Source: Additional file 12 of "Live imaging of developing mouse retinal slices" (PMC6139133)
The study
The authors set up a method for culturing 200 µm vibratome slices of early postnatal mouse retina in agarose and filming them in cross-section on an inverted confocal microscope. They test whether it can capture developmental events in retinal progenitors and in differentiating neurons.

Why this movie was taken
It is part of the test on neurons. The slice is from a postnatal day 2 Cx57-iCre; Rosa26R-mTmG mouse, in which horizontal cells express membrane-bound eGFP (green), outlining their cell bodies and neurites. The tdTomato of the other cells is not displayed. Semi-transparent grey shapes are computed, not fluorescence: each is the territory of one selected horizontal cell, built from 10 µm circles around its labelled pixels, with outlines then smoothed. Where territories of adjacent cells coincide, the overlay is brighter white. Single panel; maximum projections of 19 planes (19.90 µm deep), one every 10 min, clock from 0 to 460 min. Scale bar 20 µm.

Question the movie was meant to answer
How do the neurites and territories of neighbouring horizontal cells behave over time, and do the territories overlap, and if so where?

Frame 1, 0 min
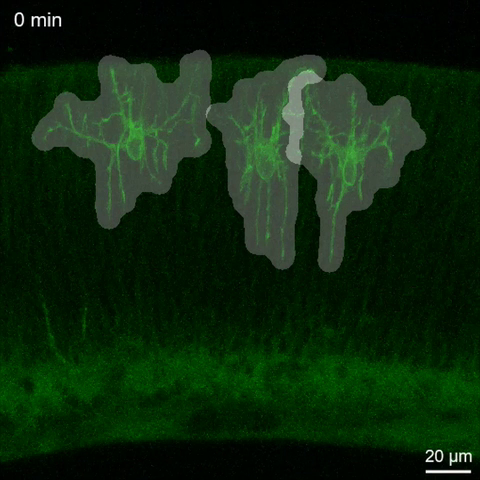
These are three horizontal cells, interneurons that in the adult spread laterally in the outer plexiform layer and modulate photoreceptor output. In the postnatal day 2 retina that layer is still forming, and fixed-tissue work shows that young horizontal cells also make transient vertical neurites. These tile with neighbouring horizontal cells through like-with-like interactions, which are thought to help space the mosaic. The experiment asks whether living neurites keep such borders while they grow and retract.

All three cells are in this immature, multipolar state. Membrane eGFP outlines each soma, its nuclear region roughly 40–50 µm below the outer (apical) surface, with branched processes reaching sideways and toward that surface and thin, sparsely branched ones descending up to about 40 µm toward the inner retina.

The territories are already largely separate. The middle and right cells share only a narrow strip where their arbors face each other, from near the apical surface to about soma level, while their descending neurites stay apart. The left and middle cells barely meet at their lateral tips. Because the territories are dilated around the neurites and projected through about 20 µm, overlap means proximity, not proven contact. One frame cannot show whether these borders are actively maintained.

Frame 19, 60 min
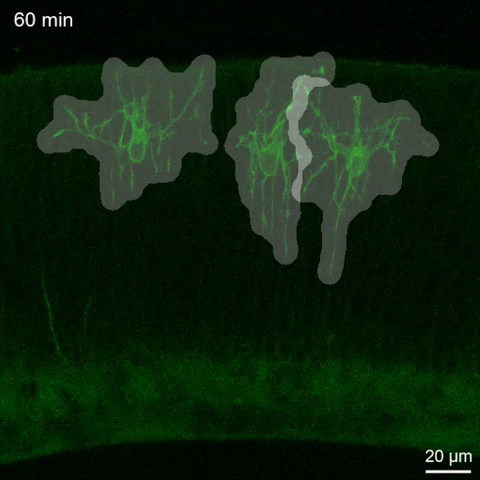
All three horizontal cells are remodelling their arbors piecemeal, individual neurites growing and withdrawing within minutes. The left and middle somata shift by no more than about 2 µm, whereas the right cell's soma rises roughly 4 µm toward the apical surface by 40 min. The left cell's deepest descending neurite shortens by about 8 µm. The right cell's longest one gains roughly 5 µm, mostly in the last 10 minutes. Such independent behaviour suggests local control of cytoskeleton and adhesion at each tip.

The middle cell withdraws its lateral tip facing the left cell within 10 minutes, and that slight overlap does not return within the hour. Meanwhile the right cell sends an oblique branch toward its middle neighbour, extending their shared border inward below the somata from 10 min on. The border bends as facing branches shift and briefly breaks at 40 min, yet stays mostly 5–10 µm wide at soma level, and the deepest descending neurites stay apart. This fits contact-dependent repulsion limiting invasion, but sparse branching could produce it too. An exception to strict separation is the middle cell's apical neurite, which arches over the right cell's edge and persists there.

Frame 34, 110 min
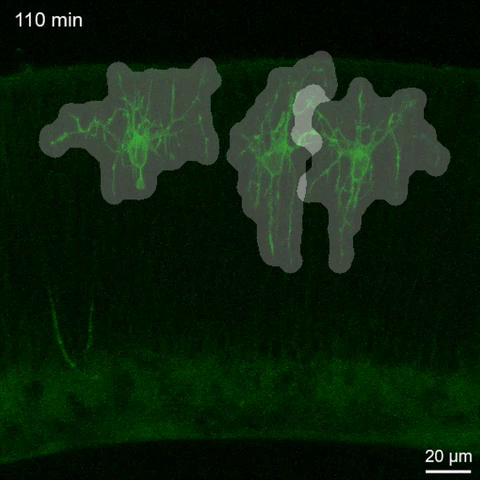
The horizontal cells keep probing and withdrawing, and the border between the middle and right cells proves elastic rather than fixed. At 70–80 min their lateral branches interdigitate near soma level, widening the overlap to roughly 15 µm; by 90 min it has narrowed again. By 110 min a gap has opened just below the somata, leaving a small deeper patch, while the more apical overlap has broadened. Brief invasion followed by partial withdrawal fits contact-dependent repulsion, but spontaneous turnover could look the same.

The descending neurites also explore without crossing. The middle cell's deepest one extends about 13 µm by 80 min, then loses more than half of that, while a sister branch lengthens and brightens. The right cell's longest gives back its earlier gain. These reversals occur with no visible overlap at that depth, so neighbour contact is not their obvious trigger.

From about 90 min, the left cell grows a new process from its soma's inner side, now about 10 µm long with a swollen, growth-cone-like tip.

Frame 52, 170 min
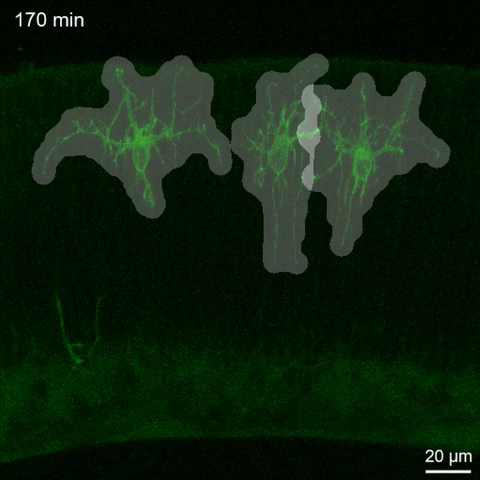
The horizontal cells keep exchanging branches without either neighbour taking over the other's territory. The overlap between the middle and right cells first widens near soma level to about 15 µm at 120 min. By 140–150 min it has narrowed to a nearly continuous strip that closes the earlier gap below the somata, and it persists, pinched in places, at 170 min. The middle cell's bright lateral branch remains inside the soma-level overlap at every time point, so this approach is tolerated rather than promptly repelled.

The left cell extends a lateral neurite toward the middle cell; a sliver of overlap appears at 150 min, then shrinks to bare touching.

Descending neurites are being selected individually. The left cell loses an outer one while its new process grows about 7 µm further and branches at the tip; its soma tapers toward that process and shifts about 3 µm inward with it. The right cell withdraws an outer one too. The middle cell's two deep neurites change length independently: one shortens by nearly 10 µm, then regrows by 160 min. None overlaps a neighbour at that depth, so intrinsic turnover could explain these.

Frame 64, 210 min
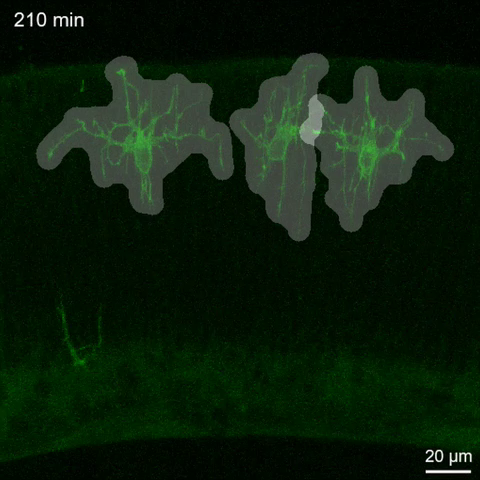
The horizontal cells mainly withdraw their descending neurites in this interval, while lateral neighbour contact narrows to one zone and two cell bodies move. The middle cell pulls both deep neurites back by roughly 11 µm within 10 minutes. By 210 min one is about 20 µm shorter and the other about 13 µm, the latter having become very faint at 200 min rather than clearly retracting. The right cell's deepest neurite loses about 10 µm. Between 170 and 200 min the middle and right somata also rise some 5 µm toward the apical surface, while the surrounding tissue does not. With no neighbour overlap at that depth, pruning linked to soma movement, or intrinsic instability of transient vertical processes, fits better than repulsion, although shared culture conditions could also contribute.

The right cell's oblique branch holds the deeper border until about 200 min, then withdraws or fades, reopening a gap below the somata. Lateral neurites at soma level stay apposed, almost bridging the cells at 200 min, and the remaining overlap extends apically from there. So proximity is not always followed by quick retreat; some contacts are probably tolerated or adhesive.

The left and middle cells separate again, although the middle cell extends a tip back toward that border.

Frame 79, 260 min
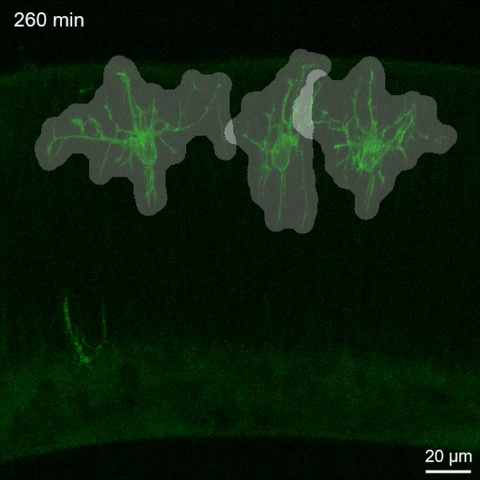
The middle and right horizontal cells move their meeting zone toward the apical surface by exchanging and re-angling individual branches. The right cell's bright lateral tip, apposed at soma level since about 200 min, does not let go: it thins and swings roughly 5 µm apically between 230 and 260 min while staying at the overlap. The contact has therefore been tolerated for about an hour. Meanwhile its more apical branches advance, and between 250 and 260 min the overlap jumps more than 10 µm further apically, beneath the middle cell's arching neurite. The middle soma sinks back about 4 µm over the same half hour, which adds to this relative shift.

Below the somata, the right cell loses the descending neurite nearest its neighbour between 230 and 240 min. After a tiny, brief touch at 240 min, a clear gap opens. That neurite was not at an overlap, so its loss points to turnover more than to repulsion. The middle cell's deep neurites, which withdrew earlier, now largely hold their length.

The left cell's soma starts to rise, by about 4 µm. It redirects its lateral arbor apically, and its drooping tip shortens, yet a small overlap with the middle cell reappears by 240 min and grows.

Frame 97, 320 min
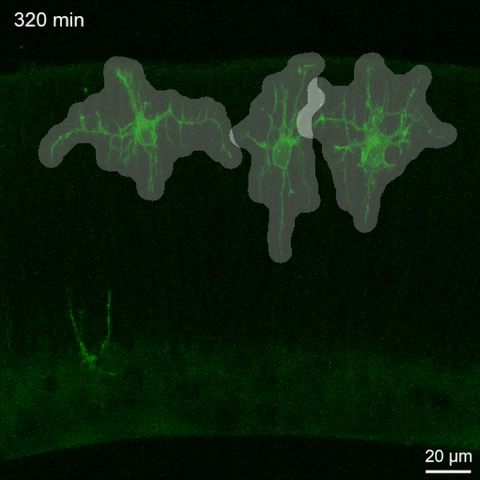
The left horizontal cell moves its cell body about 8 µm toward the apical surface, mostly between 270 and 310 min, while the surrounding tissue stays still. Its apical neurite thickens ahead of the soma, and its inner-side process is carried outward behind it, keeping roughly its length. This looks like active somal translocation, probably toward the future horizontal cell layer; in zebrafish, horizontal cells turn back apically to reach theirs (PMC9208757).

The middle cell now favours one descending neurite over its sister. The neurite beneath its soma lengthens by about 14 µm, with the main burst at 290–310 min, while the one nearer the right cell loses about 7 µm between 280 and 290 min. Opposite behaviour within one cell fits local control, perhaps with competition for membrane or cytoskeletal supply. The right cell extends its deepest neurite by about 6 µm and regrows a thin one on the side facing its neighbour, yet the gap below the somata stays open.

Overlap remains lateral and apical. The middle–right strip is stable until 300 min, thins at 310 min, then widens at its inner end as the right cell's bright lateral branch advances. The left cell's lateral process flattens and its tip droops inward again, meeting the middle cell in a strip no more than about 4 µm wide, so this contact too is tolerated without invasion.

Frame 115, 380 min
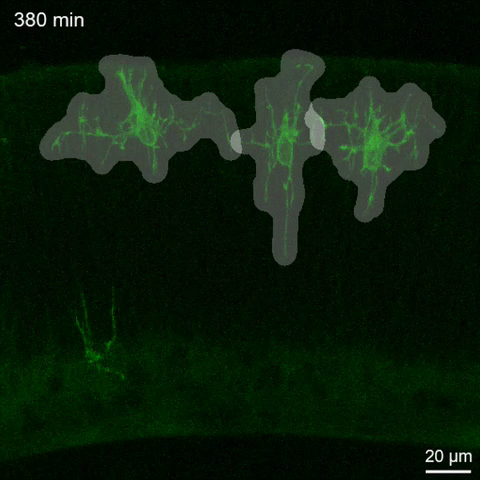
The middle and right horizontal cells return their meeting zone from apical to soma level and clear both facing descending neurites. At 330 min those neurites nearly close the gap below the somata. By 340 min the middle cell has lost its one, whereas the right cell's lingers and is gone by 380 min. Withdrawal just after close approach fits contact-dependent repulsion, but the middle cell's neurite was already shortening earlier, so intrinsic turnover remains possible.

Apically, facing branches draw back first, and the outer end of the overlap moves inward by about 10 µm between 350 and 360 min. In the next 10 minutes the right cell withdraws its upright apical neurite by roughly 10 µm, although that one lies away from its neighbour. Its lateral branch still meets the middle cell near soma level, so contact there is tolerated.

The left and middle cells enlarge their lateral overlap to about 5 µm wide from 340 min and keep it, so this border is less repulsive than it looked.

The middle cell's favoured descending neurite holds its length, while the left and right cells' deepest ones shorten by about 7 and 5 µm. Selection is still neurite by neurite.

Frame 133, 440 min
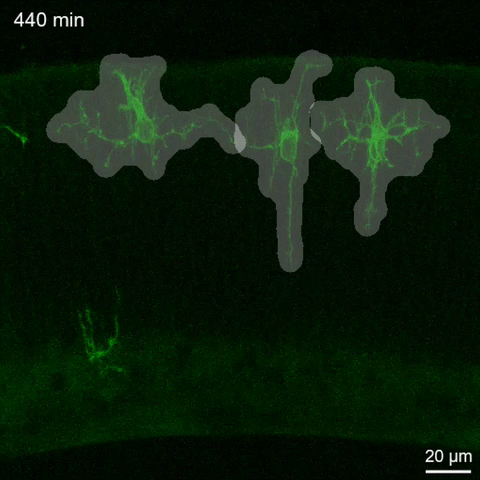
The middle and right horizontal cells pull their shared border apart without creating a wide gap. Their soma-level overlap, about 8 µm wide at 380 min, falls to a thin crescent by 400 min. A more apical patch appears at 410 min and is almost gone by 420 min; overlap is least at 420–430 min, and two slivers separated by a hairline gap remain at 440 min. Loss of the lateral contact I called tolerated, with a new approach reversed within about 10 minutes, fits contact-dependent repulsion, though ordinary turnover remains possible.

The left and middle cells never separate, but their overlap thins from about 5 to 3 µm at 410 min and regains 5 µm only by 440 min, when the middle cell sends a more apical branch toward its neighbour. This pair still seems more tolerant.

The middle and right somata each creep another 2–3 µm apically. Both inner-side borders stay open while vertical growth resumes selectively. The right cell extends its deepest neurite by about 6 µm, adding short side branches near its tip, and its apical neurite by about 4 µm, ending in a fork. The middle cell's favoured descending neurite gains about 3 µm as its outer sister shortens.

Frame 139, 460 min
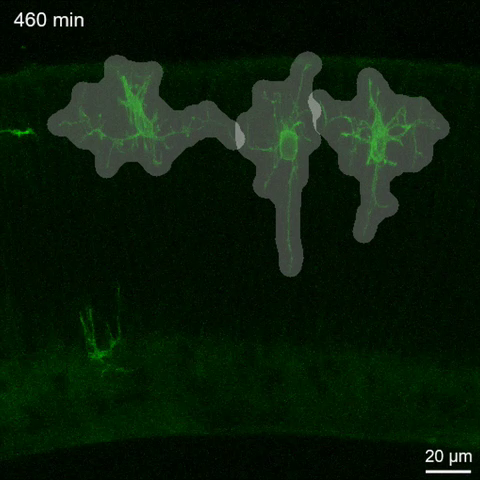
The middle and right horizontal cells re-form their border within 10 minutes, so the separation at 440 min was another swing rather than a lasting retreat. Their slivers join by 450 min. By 460 min the soma-level overlap has almost gone and a patch about 5 µm wide remains more apically, where the right cell has extended thin branches. Meanwhile the middle cell's arching apical neurite loses its sideways tip by 460 min, ending that long-lived reach toward its neighbour.

The left and middle cells keep their narrow lateral overlap. The right cell converts a short side twig on its deepest neurite into a clear branch, pointing away from the middle cell, while the main tip gains about 3 µm.

Over the whole movie, the middle and right cells overlap in shifting lateral and apical zones, plus a thin strip below the somata during the first 200 min, and their deepest neurites stay apart. Their shared area shrinks from roughly 250–550 µm² in the first 200 min to about 50 µm² or less from 390 min, far more than their arbors shrink, while all three somata end about 8–10 µm nearer the apical surface. Repeated approach and withdrawal are compatible with homotypic repulsion keeping territories distinct, but sparse arbors, soma movement and intrinsic turnover remain alternatives; testing this would require removing a neighbour or the signal.

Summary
Young horizontal cells build arbors by continual trial growth and withdrawal of single neurites while their somata keep their order in the row but shift apically. At 0 min, three multipolar cells send branches sideways, apically and inward, and overlap little. The middle and right cells exchange branches near soma level, widening their overlap to about 15–19 µm at 70–80 and 120 min, then narrowing it. The meeting zone moves apically by 260 min, returns to soma level by 380 min, almost separates at 420–440 min and re-forms by 450 min, much smaller than at the start. The left and middle cells lose contact within 10 min, touch briefly at 150 min, then keep a narrow lateral overlap from about 240 min.

Descending neurites turn over individually. Major withdrawals occur by 210 min, as the middle and right somata rise by about 5 µm; the left soma rises about 8 µm at 260–320 min. The middle cell favours one descending neurite from 290–310 min, while the left cell has only short inner-side processes by 460 min. Contact-dependent repulsion could restrain neighbours, but intrinsic turnover probably contributes, because many withdrawals occur away from overlap, and some lateral contacts last about an hour or more.

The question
The neurites are highly dynamic, yet neighbouring territories stay mostly separate. They do overlap, in shifting zones where lateral and apical branches face each other (0, 110, 260, 380 and 460 min). A thin deeper overlap below the somata, usually 4–5 µm wide, persists from 10 to 200 min, largely where the right cell's oblique branch approaches the middle cell; it then disappears apart from a brief touch at 240 min. The longest descending neurites never overlap. The middle–right overlap falls from roughly 250–550 µm² in the first 200 min to about 50 µm² or less from 390 min, although their combined territory shrinks by only about a sixth.

The movie clearly answers where these computed territories overlap. It answers only partly how the neurites behave toward each other, since 10 µm dilation and projection show proximity rather than contact. It does not show whether repulsion causes the borders, and three cells from one slice are few.

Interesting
1. All three somata end about 8–10 µm nearer the apical surface, in steps: the middle and right cells at 170–200 min, the left at 240–310 min after first sinking about 6 µm. In the same slice the tdTomato-labelled tissue moves vertically by little more than 1 µm, so drift cannot explain this. The left cell also gathers apical neurites into a thick tuft ahead of its soma. It may be late migration into the final layer: the nascent outer plexiform layer lies about 39 µm from the apical side at P3 (PMC7237215), near where the middle and right somata end. Confidence in the movement is high, in its meaning moderate. Myosin II inhibition and longer imaging would test it.

2. The middle cell goes from three long descending neurites to one by 380 min, and keeps it. Competition within the cell could select it. The loss is clear, the mechanism a guess, and phototoxicity or fading could contribute. Ablating the favoured neurite should rescue or regrow its sisters if they compete.

3. Labelled, unselected processes in the inner retina form an upright V at the edge of the inner plexiform layer, joined by a branched node that brightens and sends a side process into that layer by about 350–380 min. No soma is identifiable. Cre protein in this line was found only in horizontal cells (PMC4785380), so an amacrine cell with stray recombination, a misplaced horizontal cell or another cell type all remain possible, and drift may have exposed it. Deeper stacks and post-imaging staining for calbindin, Lim1 and Pax6 would help.

